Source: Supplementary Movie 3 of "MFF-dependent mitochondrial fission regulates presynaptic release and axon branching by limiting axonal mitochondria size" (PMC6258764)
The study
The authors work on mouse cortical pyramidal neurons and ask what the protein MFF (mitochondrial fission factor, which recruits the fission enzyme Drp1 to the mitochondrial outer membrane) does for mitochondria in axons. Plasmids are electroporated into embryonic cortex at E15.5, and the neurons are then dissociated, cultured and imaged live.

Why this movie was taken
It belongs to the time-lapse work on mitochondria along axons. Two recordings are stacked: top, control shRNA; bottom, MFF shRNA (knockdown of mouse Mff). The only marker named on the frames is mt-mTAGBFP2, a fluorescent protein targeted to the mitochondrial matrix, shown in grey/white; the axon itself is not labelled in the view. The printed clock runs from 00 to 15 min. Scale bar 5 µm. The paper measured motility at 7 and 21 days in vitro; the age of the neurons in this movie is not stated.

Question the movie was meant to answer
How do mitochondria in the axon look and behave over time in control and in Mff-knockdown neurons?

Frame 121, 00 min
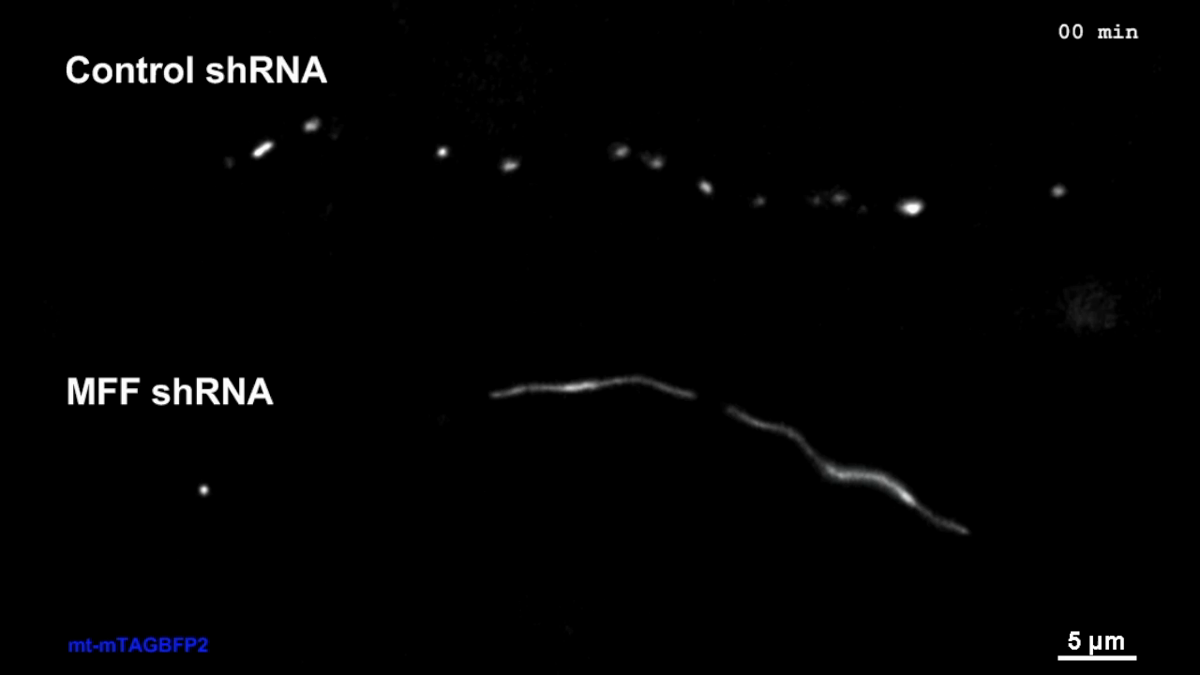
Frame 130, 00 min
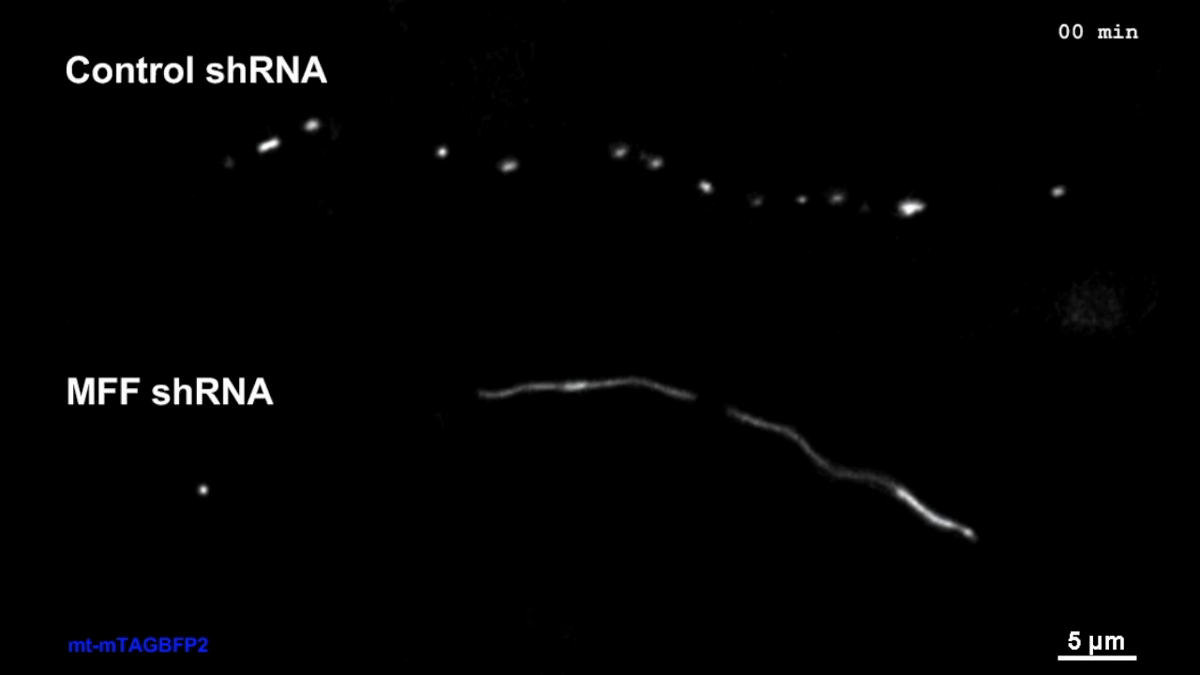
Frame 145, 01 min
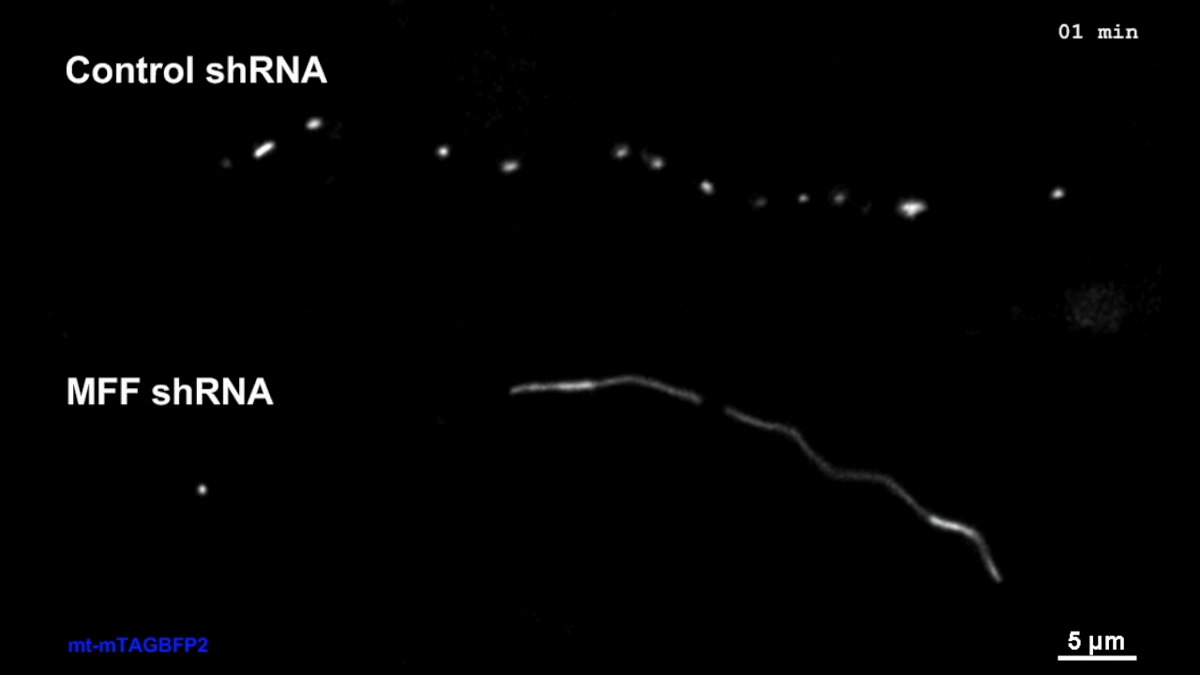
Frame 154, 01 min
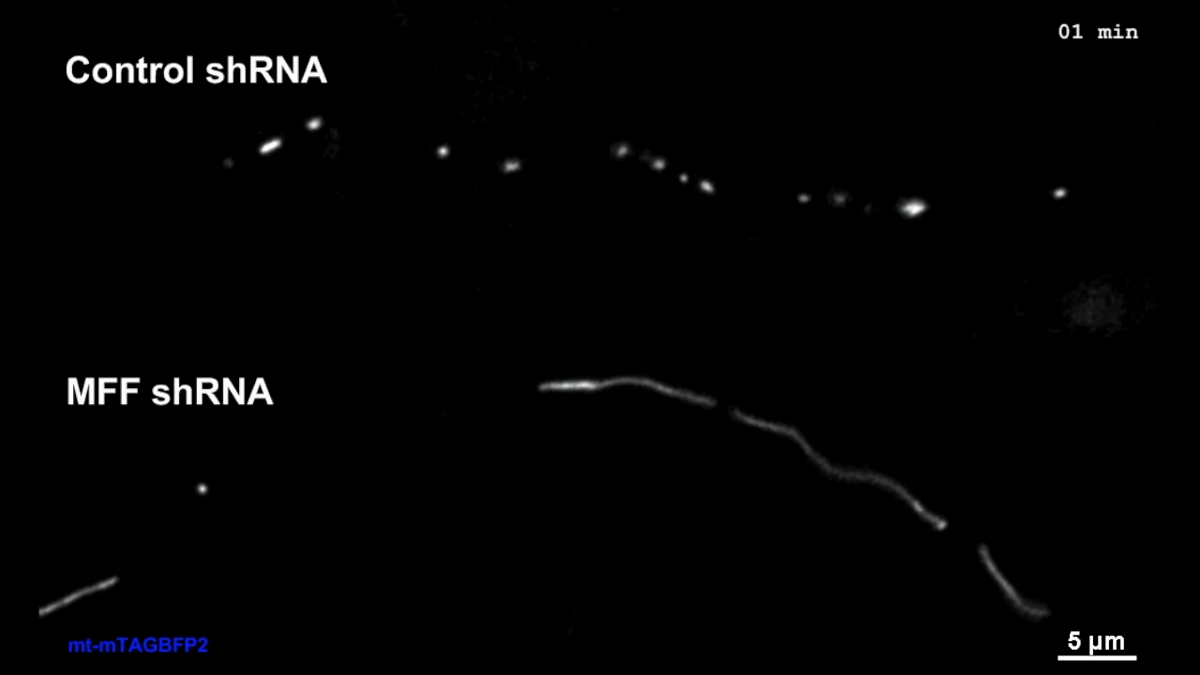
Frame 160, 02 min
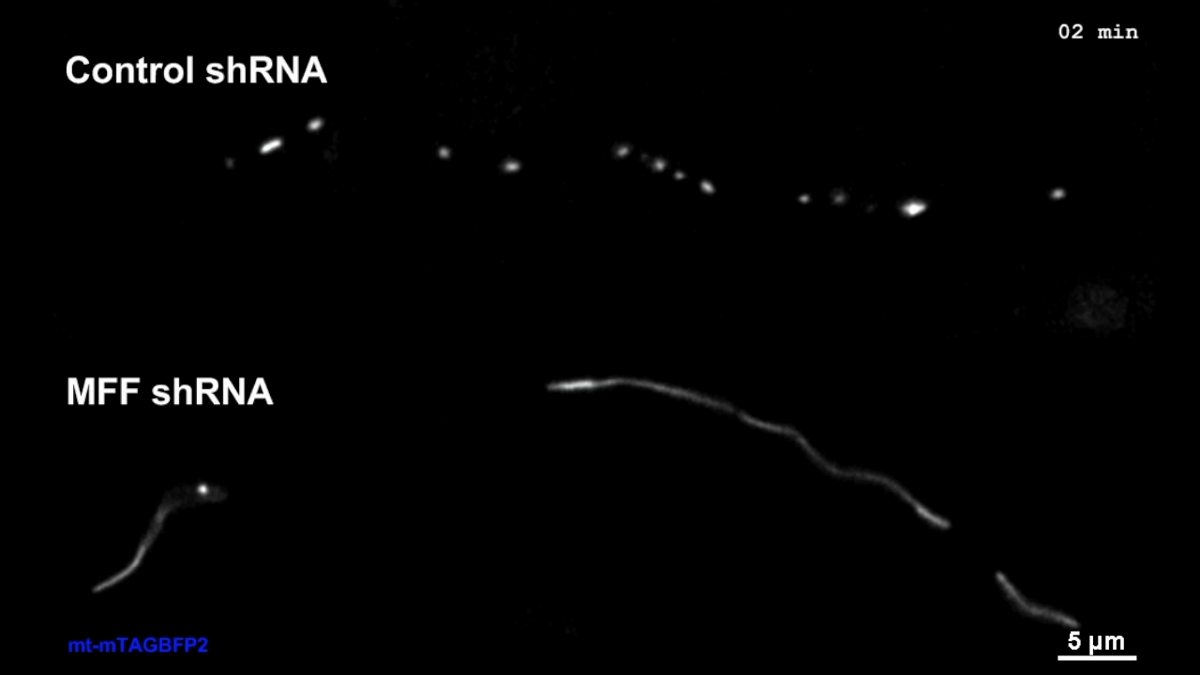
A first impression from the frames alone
One axonal site keeps a bright matrix feature for about 14 min while long tubule ends travel up to about 10 µm past it. Seen: the outward (branch-side) edge of the first tubule's bright stretch lies at nearly the same place at 00, 01, 02 and 03 min. The later bright spot (06 to 14 min) sits within about 1 µm of it, although the tubule's near end ranges over roughly 10 µm by my reading of the sheets. The spot shifts clearly (over 1 µm) only near 15 min. The notes explain the early bright stretch as two sliding organelles and the late spot separately. A single explanation fits both: a small docked mitochondrion, or an anchor on the axon, was there from the start and long tubules slid along it. Two rigid overlapping tubules would have carried the overlap with them when both ends moved the same way (frames 136-160). From other work, docking proteins such as syntaphilin can hold axonal mitochondria. A short organelle hidden under long ones would mean MFF loss does not elongate every mitochondrion. A fixed focal or geometric effect is the main rival.

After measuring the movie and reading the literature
A bright spot stays while long mitochondria slide past
In one nerve-cell axon lacking the fission factor MFF, one bright mitochondrial spot stayed within about 3 µm for 14.5 minutes while the end of a long mitochondrion ranged over about 8 µm and another long mitochondrion passed through; a short, loosely held mitochondrion beneath the long ones would explain it but was never seen uncovered.

The observation holds for one spot in one axon. A kymograph along the MFF-knockdown axon shows a bright feature staying between 39.3 and 42.1 µm along the path, while the near end of the tubule wanders between about 30 and 38 µm and finally reaches 27. It is not rigidly fixed. It creeps outward 1.5 µm while an incoming mitochondrion lies at it, relaxes about half a micrometre, and is dragged 1.8 µm with the near end in the last half minute.

The deciding tests cannot be run here: there is no z-stack, no axon or anchor label, and no photoconversion of this spot. What can be measured is brightness. When a second mitochondrion arrives, the flanking tubule more than doubles, but the spot's excess stays near 1400 units; a focal or thickness effect should scale with it. The spot precedes the visitor and outlasts it. Late in the film its peak is about twice the sum of both flanks.

Several results point the other way. Early on, and again at 4.3-5.7 min, the peak does not clearly exceed the flank sum, as two overlapping tubule ends would give. The excess rises when the left arm shortens, and nearly halves in the final drag. The spot is never uncovered. So a compliant hold on extra matrix is well supported, but a separate short mitochondrion is only somewhat likelier than a dense node or fold.

Two bare dots in knockdown axons show that a short mitochondrion can stay while a long one moves over it. In Movie 3 a solitary dot is passed once and remains, losing about a quarter of its signal; retained control puncta lose 17-27% too. In Movie 2 a dot has a green/red ratio of 0.38-0.46 when bare and 0.39-0.49 when nearly bare again after a long covering, while the adjoining tubule, which fused with a green mitochondrion, is mostly 0.8-1.2. That is one dot in one axon, and a crossing neurite is not excluded.

Being passed is ordinary: in the control axon 4 of 8 detected puncta stay within 0.3 µm after a mover goes by, and fly axons show the same. The paper's length plot already shows many short mitochondria after knockdown, and the Movie 2 dot is visible without comment in Fig. 3c. This is a new case of a known behaviour. What remains worth testing is the non-mixing: convert only the docked dot, with a z-stack and an axon label.

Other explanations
1. Anchored dense node, fold or persistent overlap of tubule ends (about 35-40%). For: drag with the near end, halved excess at the end, excess rising as the left arm shortens, peak near the flank sum at 0-1.7 min and at or below it at 4.3-5.7. Against: late peak about 2.1 times the flank sum, and the spot survives passage of a second mitochondrion.
2. Fixed focal or geometric effect (about 7%). Against: additive excess; the feature moved 1.5 µm and later 1.8 µm. For: no z-stack exists; transverse width is slightly larger at the spot (0.45-0.49 vs 0.38-0.47 µm).
3. Two sliding tubules carrying their overlap with them (about 8%). The far bright stretch shows how that looks; this spot does not behave so for most of the film. At 6-10 min the trailing end of the incoming mitochondrion does sit at the spot and could explain the outward creep.
4. Drift, bleaching or clipping do not account for it.
For the Movie 2 dot: it may lie in a crossing neurite or beside the tubule without contact; no axon label is shown to exclude this.

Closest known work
Nearest: PMC4705540 (passages opened), Drosophila larval axons. Same: stationary mitochondria passed by moving ones, sometimes fusing, sometimes simply passing, with long overlaps noted and excluded. Differs: no fission-factor loss or long tubules sliding repeatedly over one dot in the passages read. Left as new: one two-colour knockdown example of a dot staying unmixed under a sliding tubule, plus one spot that fits it.
PMC6258764 (source, opened): same recordings, length heterogeneity, passing-over acknowledged.
PMC3981180 (passages opened): contiguous HeLa mitochondria can couple without matrix exchange, also after Drp1 loss; no axonal docking.
PMC4930613 (abstract only): syntaphilin/DISC1 anchoring, a candidate anchor not tested here.

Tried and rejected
First crops and path missed the tubule and were redone. Texture cross-correlation, meant to show whether matrix slides through the site, was uninformative: jumps to 1.5 µm with hardly better fit than zero shift; its script also stopped on an error after the useful lines. Far-end readout R jumps when tubules touch and was not used. Solitary-dot area during passage is unreliable. Movie 2 frames with the dot covered are not a clean colour test: frame 133 reads 0.98, 139 reads 0.76, 181 reads 0.62, and 187 and 193 (1.06, 0.83) picked the tubule; I now rest on bare or nearly bare frames only. In the control count one of nine detections was background glow off the axon and was dropped; puncta near the cropped upper edge may be missed.

